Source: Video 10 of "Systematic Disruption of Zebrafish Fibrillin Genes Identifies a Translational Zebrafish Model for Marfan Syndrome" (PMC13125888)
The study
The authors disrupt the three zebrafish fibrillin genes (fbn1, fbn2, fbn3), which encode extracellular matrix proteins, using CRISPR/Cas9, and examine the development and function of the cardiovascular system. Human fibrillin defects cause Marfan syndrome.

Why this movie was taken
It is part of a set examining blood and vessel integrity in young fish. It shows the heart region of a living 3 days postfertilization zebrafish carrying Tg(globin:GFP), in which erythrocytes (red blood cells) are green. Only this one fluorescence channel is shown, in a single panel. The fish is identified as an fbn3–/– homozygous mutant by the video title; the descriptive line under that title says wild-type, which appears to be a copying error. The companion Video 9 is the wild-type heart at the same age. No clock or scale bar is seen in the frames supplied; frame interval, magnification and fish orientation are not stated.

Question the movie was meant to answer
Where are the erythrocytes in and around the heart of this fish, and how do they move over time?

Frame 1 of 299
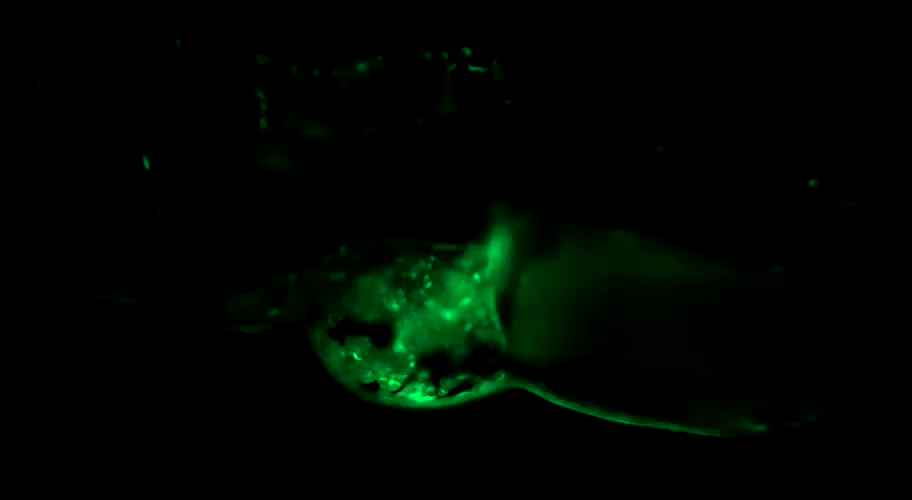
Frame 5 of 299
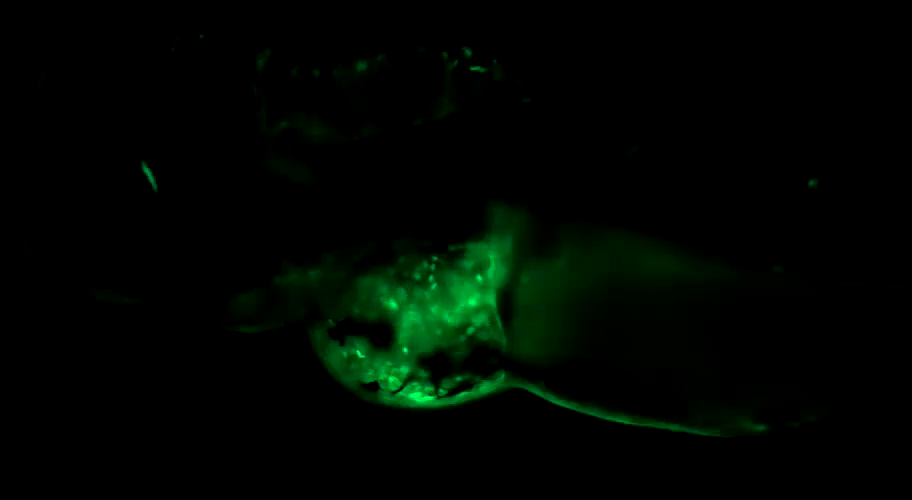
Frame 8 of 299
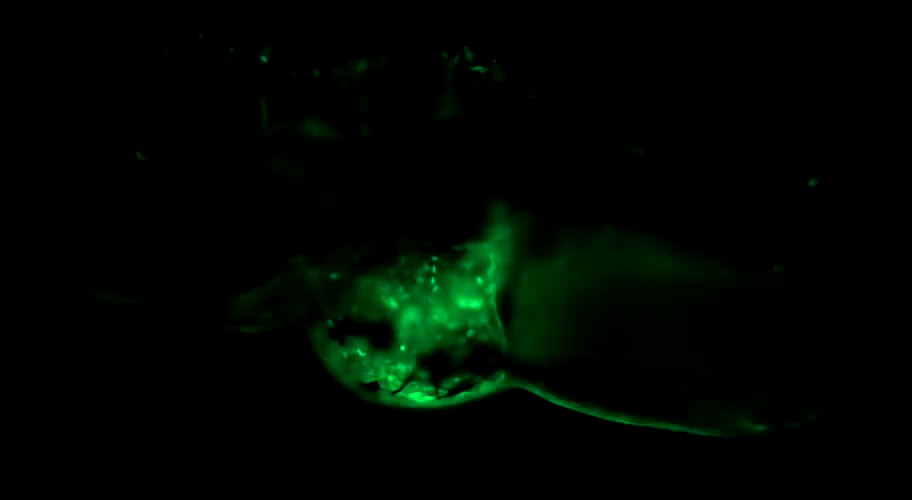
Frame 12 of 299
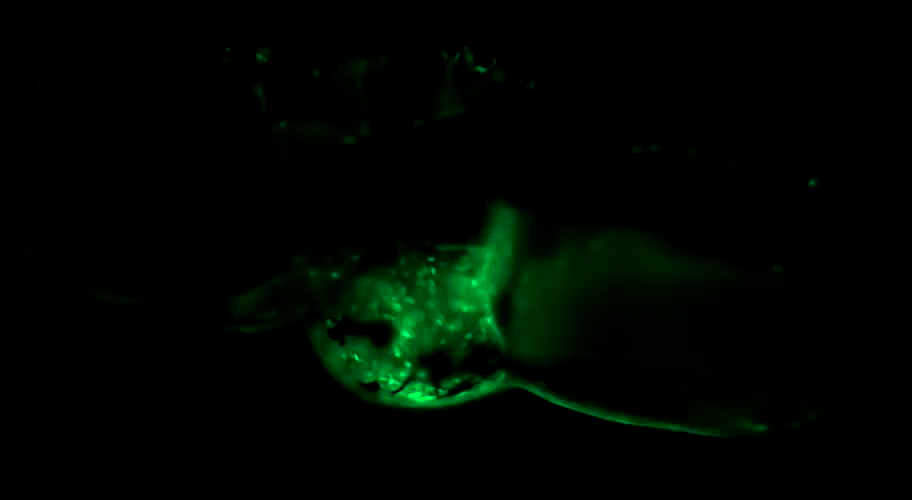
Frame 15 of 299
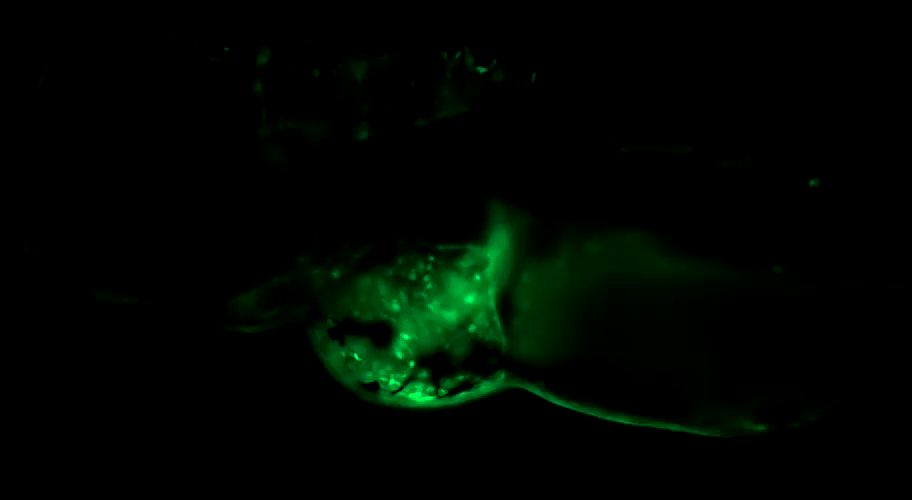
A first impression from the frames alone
A stable pool of erythrocytes rocks beside a working circulation. Many separate erythrocytes around the heart move to and fro with each beat without being carried off. Meanwhile other cells enter at the yolk's front edge and travel in pulses through head and trunk. The wild-type companion has a dark space around a compact heart, so blood outside the chambers is the best reading. The pool is present at frame 1 and shows no obvious overall growth, so the escape was probably earlier, slow, or sealed. Overlapping or dilated chambers, or cells trapped under detached endocardium, remain possible because no wall is labelled.

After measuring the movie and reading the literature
Leaked blood cells rock around mutant fish heart
In one young zebrafish lacking fibrillin-3, many red blood cells beside the heart are pushed back and forth by each beat and come back to almost the same place, while a thinner stream of other red cells still circulates; the authors already describe this fish as leaking blood into the sac around the heart.

What this movie cannot show comes first. No vessel or heart wall is labelled, so it cannot prove which compartment the red cells occupy; there is no second mutant heart movie; and the clip, about 21 beats long, cannot date the escape or show it has sealed.

What can be tested is whether the cells stay. Blood that flows is replaced at each beat, so its fine pattern at a fixed place should be unrelated one beat later. Cells that only rock should move away at half a beat and be back after a full one. After discarding repeated frames and using the measured beat, I divided the images into small tiles. In the mutant's upper pool 10 of 12 tiles rock and return, and in the ventral pocket 8 of 12. In the same fish's yolk-edge vein, jaw and head vessels 0 of 62 do, and in the wild-type heart 0 of 22. Overall brightness changes by less than 3%. A retained, rocking population beside a working circulation is therefore real in this fish.

Several results narrow the first reading. The forward upper part is renewed with every beat (1 of 12 tiles), and only half of the mid pool returns (5 of 10). The upper pattern is lost within four beats, so cells are slowly stirred. The bright ventral floor hardly moves and resembles a line seen in wild type. Following single cells did not help: tracks in the vein passed the same criterion as often as many in the pool (18 of 36 against 26 of 46), so I do not use them.

Where are the cells? They fill a rounded bulge out to the body outline, below the contracting region, where wild type is dark. Pericardial blood is the best reading, about 85%. Cells beneath detached atrial endocardium may contribute to the upper pool.

The source paper already reports this: severe mutants leak erythrocytes that accumulate in the pericardial sac, and the legend of this video says so. Figure 3 shows reddish pericardial bulges and torn atrial endocardium; Figure 5 shows detachment in triple mutants but no red-cell imaging. Supplemental Figure 6 could be read only as a legend. What remains is a measurement of beat-by-beat return in one fish, and a hint of thinned circulation (head vessels lit 15% of the time against 48%, trunk 6% against 47%) that differences of display or focus could also produce. The finding is real, ordinary for this mutant, and already explained by its authors.

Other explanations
1. Cells trapped between detached endocardium and muscle in a dilated atrium. Atrial detachment is reported in severe mutants. Could explain part of the upper and mid pool, which darkens in sequence with the chambers; fits poorly with the ventral pocket, which reaches the bulge outline below the contracting region. About 11% as the main explanation, about 30% as a contributor. The optical sections needed to decide do not exist here.
2. Dilated chambers with regurgitation or stasis only: same-fish vein and jaw are renewed (0 of 11 tiles return) while most pool tiles return. About 3%.
3. Artefact: repeats were removed and beat phase was measured from the movie; half-beat values are lower; vessels in the same fish give near zero. About 1% for the rocking pool. Part of the bright floor may still be tissue.

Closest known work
PMC13125888 (opened; source): same movie, same conclusion of pericardial leakage. Left as new: only a measurement that the pool returns each beat, in one fish. PMC8569146 (opened): mouse Dsg2 mutants with blood in the pericardial cavity and often an apparently intact wall; other species, gene and mechanism, fixed tissue. PMC3197495 (opened): beta-lapachone zebrafish with pericardial edema, endocardial damage and few circulating erythrocytes; loss by cell death, no pericardial pool in the passages read. Earlier fbn3 mutants (scotch tape, puff daddy) were known only through the source; searches did not return those papers.

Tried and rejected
Block matching scored vessels as highly as the pool. Single-cell tracking did not separate pool from vein and is no longer used as support. A heavier tracking run returned only a montage. Pool growth looked for, not found. A second mutant heart movie: none listed (a check was a missing file). The supplementary picture could not be shown. Literature searches gave nothing closer.

